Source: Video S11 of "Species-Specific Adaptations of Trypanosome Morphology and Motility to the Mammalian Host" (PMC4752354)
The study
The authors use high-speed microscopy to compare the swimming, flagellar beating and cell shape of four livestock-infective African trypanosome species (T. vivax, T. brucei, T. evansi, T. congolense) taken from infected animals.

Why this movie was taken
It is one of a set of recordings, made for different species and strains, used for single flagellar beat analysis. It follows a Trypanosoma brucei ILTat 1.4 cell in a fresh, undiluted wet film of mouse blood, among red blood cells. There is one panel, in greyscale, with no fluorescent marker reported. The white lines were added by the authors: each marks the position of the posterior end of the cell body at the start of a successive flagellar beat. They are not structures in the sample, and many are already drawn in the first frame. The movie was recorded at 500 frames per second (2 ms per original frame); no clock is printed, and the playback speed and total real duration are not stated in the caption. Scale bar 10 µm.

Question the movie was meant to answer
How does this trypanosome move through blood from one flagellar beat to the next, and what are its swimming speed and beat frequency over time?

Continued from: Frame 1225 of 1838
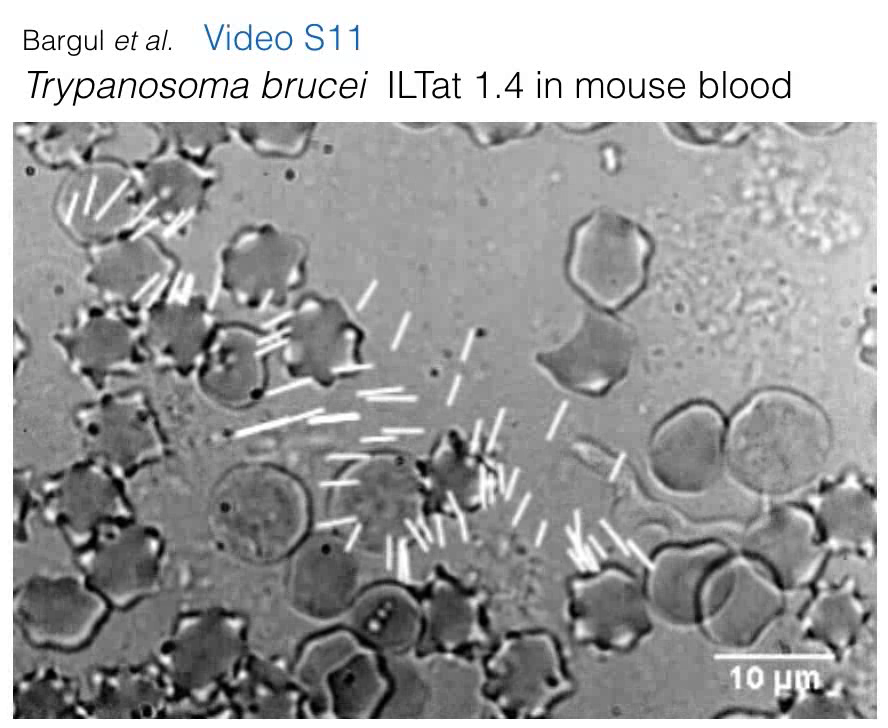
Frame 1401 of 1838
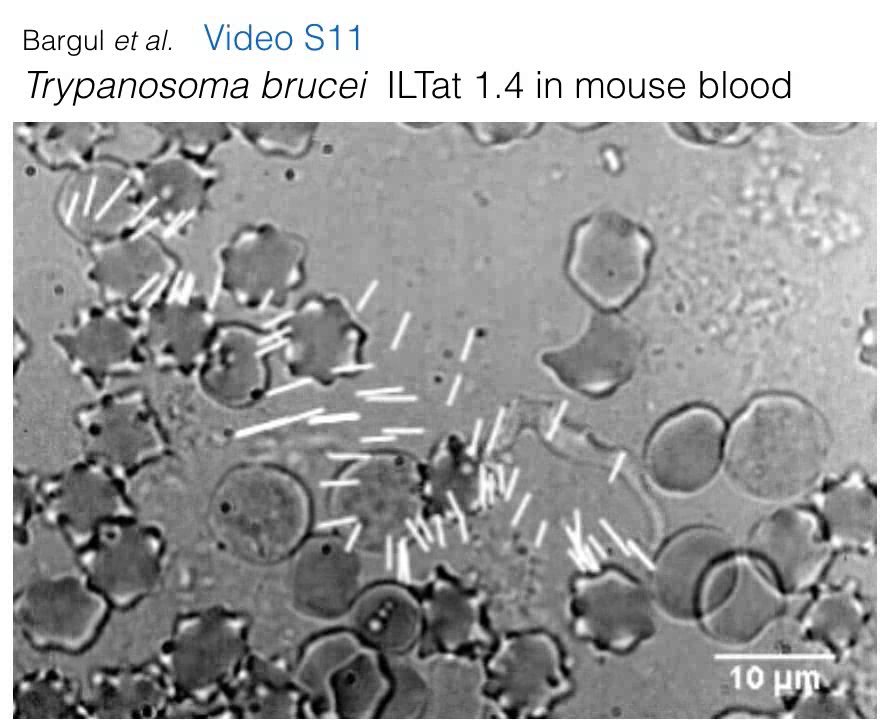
The trypanosome is backing out of the red-cell cluster. The broad posterior leads toward the crenated cell, while the slender anterior part follows out of the gap, its tip still bending near the lower red cell at the end. The rear advances roughly 8 µm in the first half of the interval, then mostly changes shape beside the crenated cell. This fits the widely spaced marks in the plasma being long posterior steps.

The body's main bend stays almost fixed in the plasma and then shifts toward the front while the rear backs past it, so relative to the cell it travels about 3 µm tipward. That is the base-to-tip pattern which drives backward swimming in other work (PMC3499580), although elastic recoil from the gap could contribute. It lets the parasite escape without turning its whole body. On its way out the front briefly notches the lower red cell and dents the edge of the oval one. Both recover and the flattened lower cell rounds up again, so these shape changes were reversible, but the gap itself stays open.

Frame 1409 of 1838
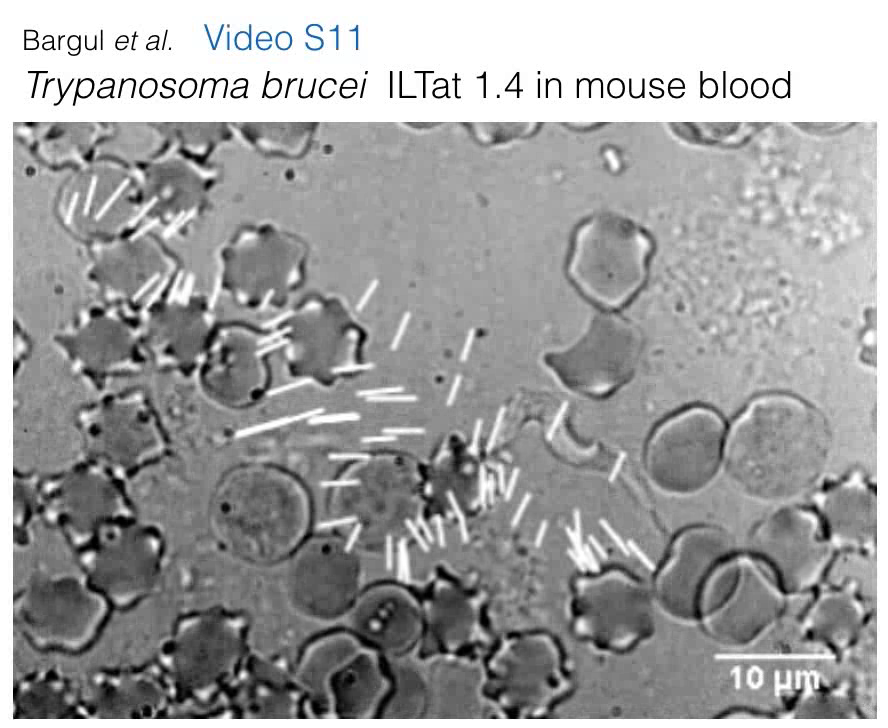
The trypanosome has paused its withdrawal and is building a strong new bend in its body, so this stretch of beating reshapes the cell rather than carrying it. The rear stays beside the crenated cell. The slender anterior part, hooked at first, swings out of its curve and then straightens toward the lower smooth red cell. Meanwhile the thicker mid-body bends into a deep trough.

An old bend running off the tip while a new one forms nearer the base fits the base-to-tip beating of the withdrawal. So short a stretch cannot show the new bend moving, and rotation of the cell could bring an existing bend into profile.

The lower red cell, round at the start, ends with a shallow notch on the side facing the parasite. The extended tip probably presses lightly on its soft membrane, so the front has not fully cleared the cluster.

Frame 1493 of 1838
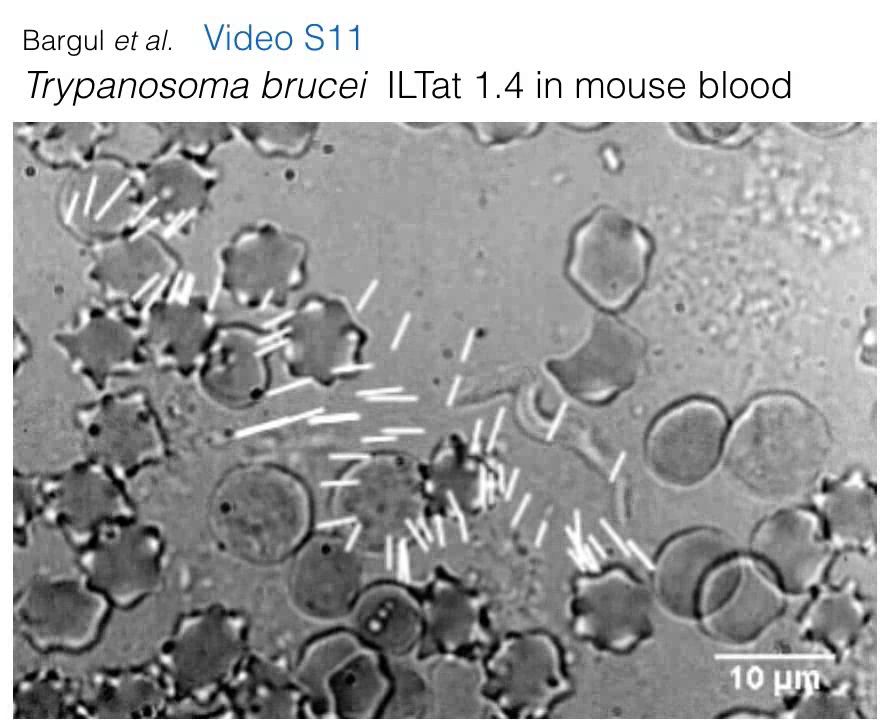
The trypanosome resumes its rear-first withdrawal. The posterior end advances about 5 µm past the crenated cell, past one mark and on to the next in open plasma, and then stays nearly in place while the body keeps bending. The slender anterior part lets go of the lower smooth red cell, hooks across to the edge of the oval red cell above, folds back on itself, and touches it again before pulling away.

Two beats can be followed here, and both run from base to tip. A trough in the mid-body slides toward the front, about 6 µm in roughly 70 ms if each frame is one 2 ms exposure, and folds the thin tip into a hook as it runs off. A second trough then repeats the course. The same shape recurs about every 50–60 frames, or 8–10 times per second. Slow, large, hook-forming beats of this kind are described for backward-swimming *T. brucei*, at 13 Hz against 18 Hz forward (PMC3499580). The reversed beat therefore probably drives the retreat.

The lower red cell's notch disappears as soon as the front leaves, supporting light contact and elastic recoil. Contact with the oval cell is just as short and leaves no lasting dent, so the parasite is now almost free of the cluster.

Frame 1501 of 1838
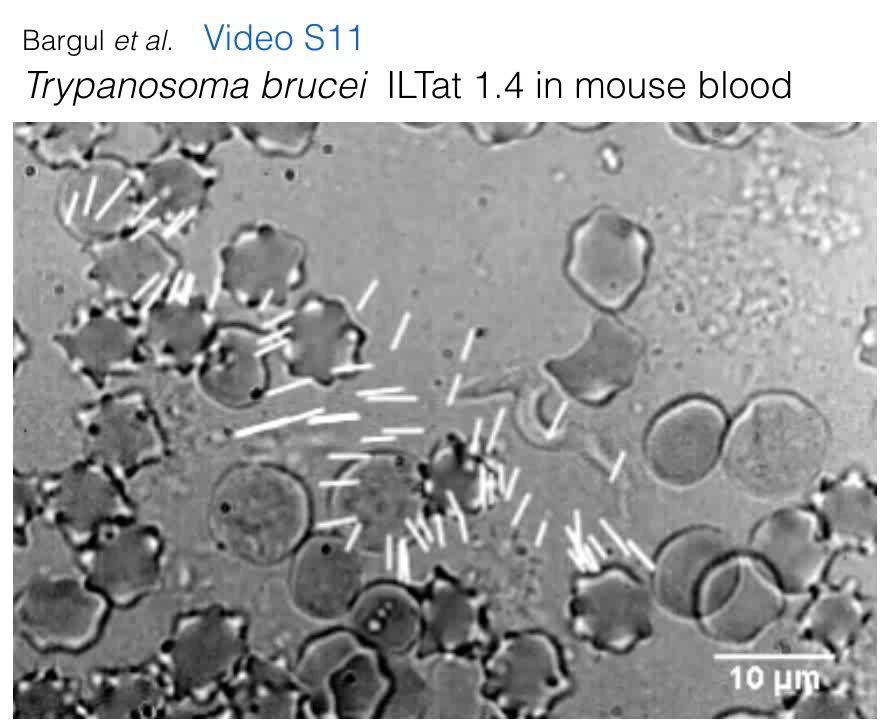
The trypanosome holds its position here and changes shape mainly at its thin front. Its posterior end stays beside the same authors' mark, and the strong bend next to the pointed red cell persists with only a slight change in its curve and a small shift toward the front. Such a small change suggests that these views cover only part of a beat, so the lack of travel does not mean that the backward swimming has ended.

The slender anterior part, a distinct curved line at first, quickly becomes faint and stays so. It probably swung or rolled partly out of the focal plane, as a flexible front would when the flagellar wave is three-dimensional. A fast sideways sweep could also blur it. The neighbouring red cells neither shift nor dent, so this movement meets mostly plasma, where viscous drag is the main resistance.

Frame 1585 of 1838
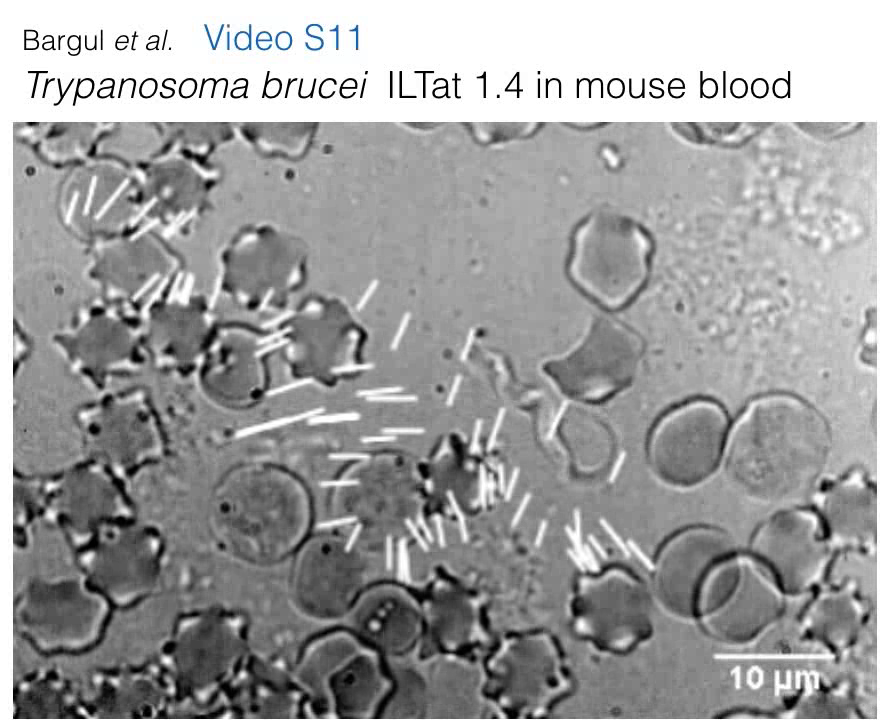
The trypanosome folds its slender front back on itself while its posterior end swings about 4 µm to the next of the authors' marks, so the rear still leads. The front first closes into a narrow fold, then opens into an S-shaped bend and turns back along the body, forming a loop about 5 µm across with its thin limb reaching up toward the pointed red cell. The rear swings as this loop closes, and the loop then narrows, rounds and largely persists.

The loop is the end of another base-to-tip wave: the strong bend beside the pointed cell travels forward along the body until its outer curve lies in the thin front. A bend this tight shows how flexible the front is, and probably combines active flagellar bending with body rotation. Folding the front may help pivot the stiffer rear, since viscous drag on the swinging front must be balanced by the rest of the body; a light push against the pointed cell is also possible. That cell barely deforms, so any contact is weak. The front is now fully clear of the red-cell cluster.

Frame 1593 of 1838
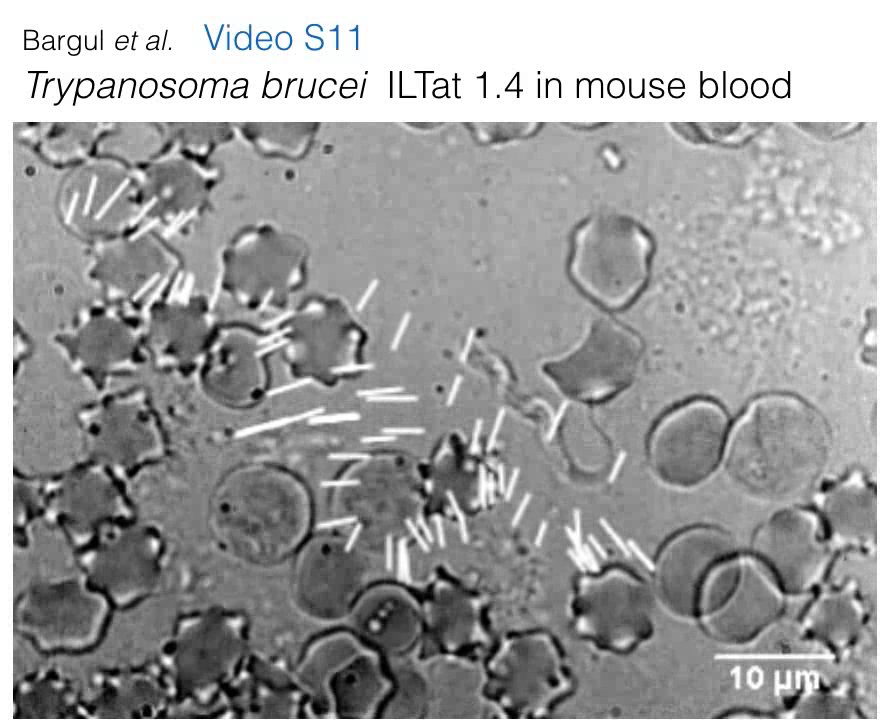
The trypanosome keeps its posterior end at the same authors' mark and changes shape mainly where the slender front joins the thicker body. The loop narrows from roughly 6 to 4.5 µm because its body-side limb moves inward, while its far limb, facing the paired smooth red cells, stays nearly in place. The neighbouring mid-body, sharply kinked at first, now runs more smoothly into the loop.

This is probably part of one flagellar beat: active axonemal bending redistributes curvature along the attached flagellum, and the elastic, microtubule-braced body unbends beside it. Slight rotation of a three-dimensional bend could give the same outline, and so small a change does not show wave direction. The rear did not move as the loop narrowed, so at this scale of motion the flexible front can change shape without turning the stiffer posterior. The pointed red cell keeps its outline, so there is no sign of the parasite pushing against it.

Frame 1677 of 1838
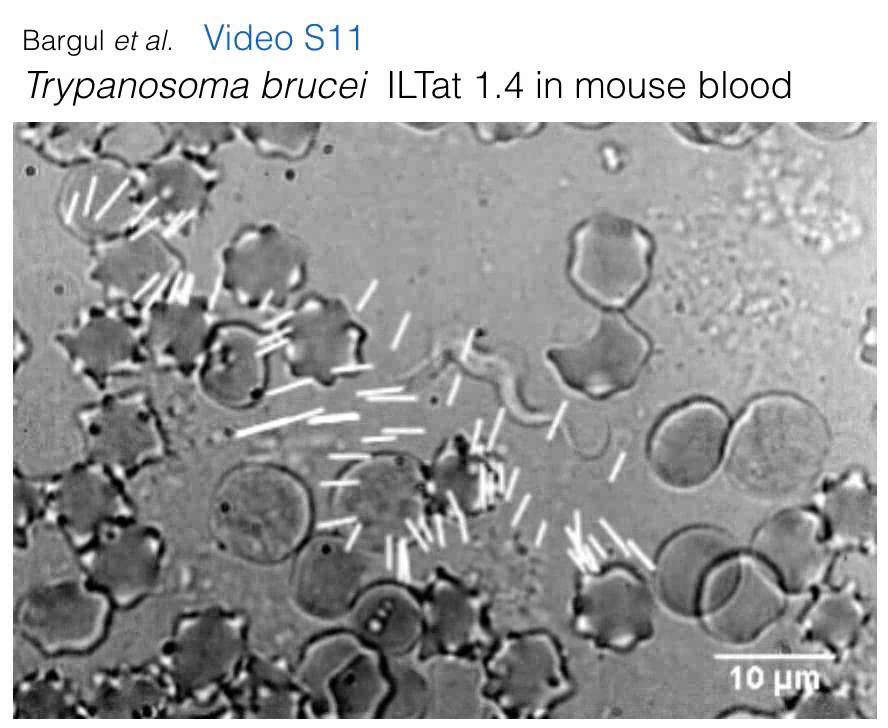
The trypanosome resumes its rear-first swim, so the narrowing loop was part of continuing beating, not a stop. The posterior end leaves its mark and moves about 5 µm toward the next widely spaced one within the first half of the interval. It then mainly swings from side to side, ending faint and thin, probably because the rear has rolled out of focus.

The front is reshaped repeatedly meanwhile. Its loop closes, opens into a shallow S and becomes an arc that sweeps in beneath the pointed red cell, then re-forms smaller before ending as a hook. The return of similar shapes fits successive base-to-tip beats, each throwing the flexible front into a loop as the cell backs up.

The pointed red cell now takes a clear hit. As the front passes under its near side, a dark fold cuts across its corner, lasts about 20 frames, and opens again once the front leaves. The outline recovers, as expected of an elastic spectrin skeleton, but the cell has rocked and ends joined to its upper neighbour by a narrow neck. The timing points to a push from the parasite, though fluid stirred by the front could add to it.

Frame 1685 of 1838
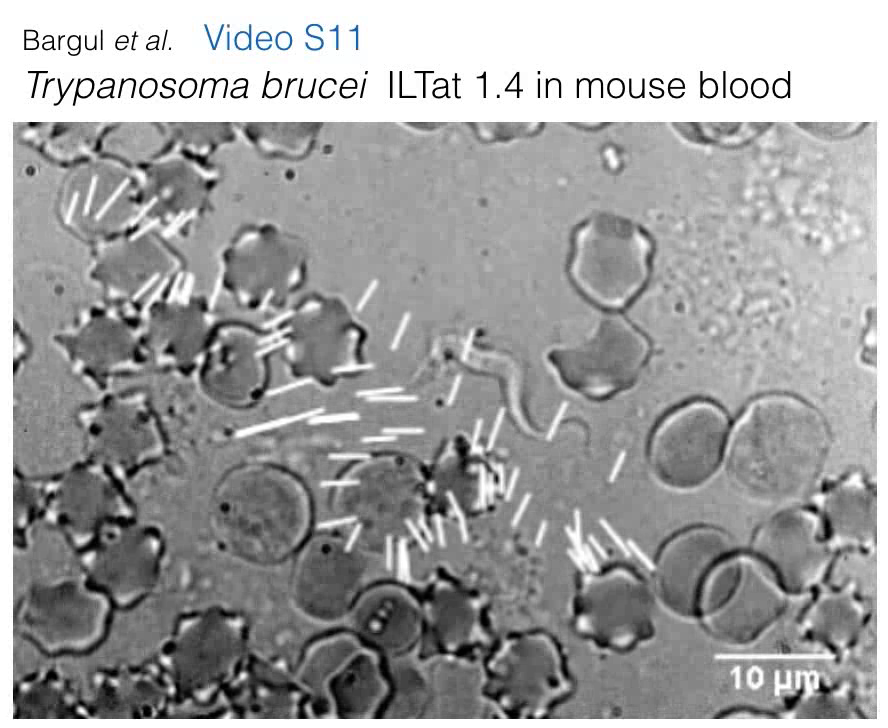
The trypanosome is reversing the bend at its slender anterior tip, probably part of a single flagellar beat, while its whole body hardly travels. The tip starts as a cup-shaped hook, straightens into a steep line, then curves the opposite way into a small arch close to the body. Just behind it, the thicker body sinks into a deeper trough, with a straighter, steeper stretch leading up to the rear.

Opposite sets of axonemal doublets probably slide in turn to switch the curvature, and the attached body bends with them. The old hook running off the tip while the next trough advances behind it fits the base-to-tip beat of the retreat, though over so short a stretch rotation of the cell could look similar.

The faint rear tilts more steeply without a clear advance. The pointed red cell stays joined to its neighbour and keeps its shape, so the beat meets mainly plasma drag.

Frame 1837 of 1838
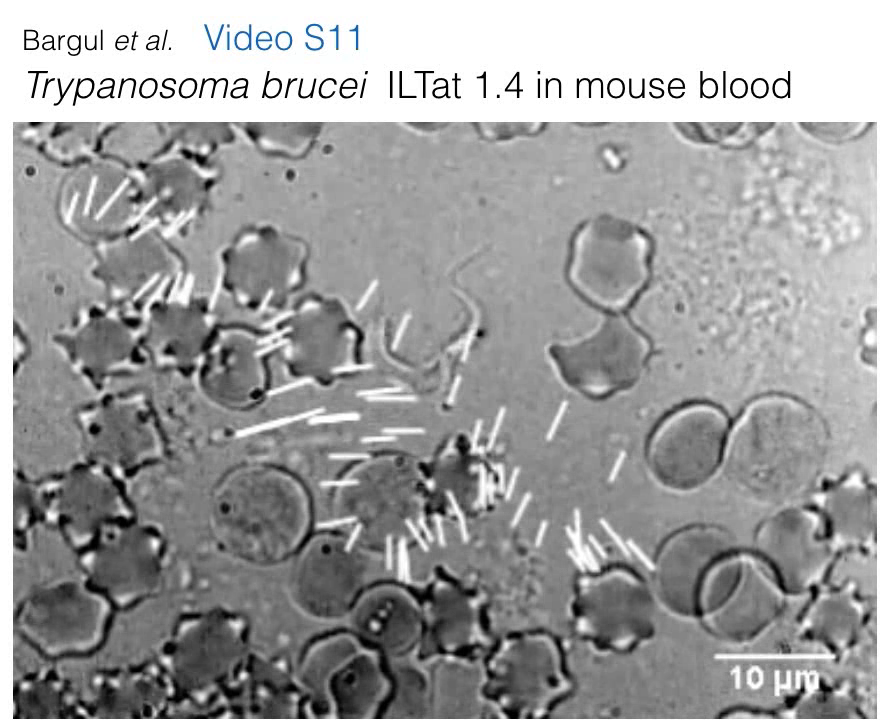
The trypanosome continues its rear-first retreat and ends the recording folded into a U. Its posterior first slips roughly 5 µm toward the crenated cell near the plasma's upper edge, then turns upward beside that cell, along the last of the authors' marks. Early on, troughs still run forward along the body and off the slender tip, so base-to-tip beating carries on. Travel then stops while bending deepens. The front hooks, reaches the pointed red cell's corner, then swings about a quarter turn and finishes as a thin line in open plasma. The last dozen frames repeat one picture, so the final stillness is not behaviour.

With the rear halted, probably by the nearby crenated cell or a turn out of focus, continued flagellar beating bends the flexible body and sweeps its front. Both red cells keep their general shape, so any contact is light.

Across the movie, tip-to-base beating carried the parasite forward until its front stalled among red cells, and base-to-tip beating then backed it out in longer steps per beat.

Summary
A bloodstream *T. brucei* swims by bending its attached flagellum, whose waves deform the elastic, microtubule-braced body. From other work, tip-to-base waves drive forward swimming and base-to-tip waves drive backing up (PMC3499580). Both can be followed here: bends run toward the rear while the cell probes forward (about 725–790) and toward the tip during its retreat (clearest at 1409–1541).

Tip first, the parasite threaded a gap between red cells (frames 1–265), turned around a smooth red cell (to 505) and emerged beyond it (665). It probed with its thin front (673–765), then crossed about 10 µm of plasma and pried two red cells apart (to 997). Its rear never followed. It began to back out at about frame 1150 and was clearly rear first by 1225. It retreated in separate advances while its front folded and looped, ending in a U beside a crenated cell (about 1825; the last dozen frames repeat one picture).

Red cells dented, folded, rotated and shifted; most recovered, probably through spectrin elasticity. If each frame is one 2 ms exposure, the run lasts about 3.7 s.

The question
Answered in outline. Forward travel was mostly short posterior steps near red cells (1–665, crowded again by 997). Backward travel had marks about 2–8 µm apart (about 1150–1745).

Of roughly 60 marks, about 55 belong to the forward run and eight to the retreat. At 2 ms per frame that means about 20–25 beats/s forward and 7 backward; bends recurring every 50–60 frames give 8–10 backward. Published values are 18 Hz forward and 13 Hz backward (PMC3499580). Path speed is near 30–35 µm/s both ways, so longer backward steps do not mean faster swimming. Overlapping marks, their order and the frame timing make these estimates uncertain.

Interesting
1. Reversal changes the beat mode. Retreat combines base-to-tip waves, rarer marks and large, hook-forming bends, as described for backward swimmers (PMC3499580). Confident of direction and slowing, less of the exact rate. Test: trace flagellar curvature in every original frame, with the tip labelled.

2. Failure to pass a gap may trigger reversal. The front opened the cluster by 997, yet the rear stayed outside and then led away. Other work found backward swimming in tight pillar arrays and collagen, and proposed mechanical resistance as the trigger (PMC3499580). One event here cannot exclude coincidence. Test: film many cells at microfabricated gaps of set width, and compare reversal rates with open medium.

3. Contact may leave lasting shape changes. The small red cell near the start keeps its crease to the end, whereas other touched cells rebound within tens of milliseconds. Two smooth red cells on the route show no lasting change in brightness, so nothing suggests haemoglobin loss. Neighbours may simply hold the creased cell folded. Low confidence. Test: compare how long folds last in free and crowded red cells after a parasite passes.

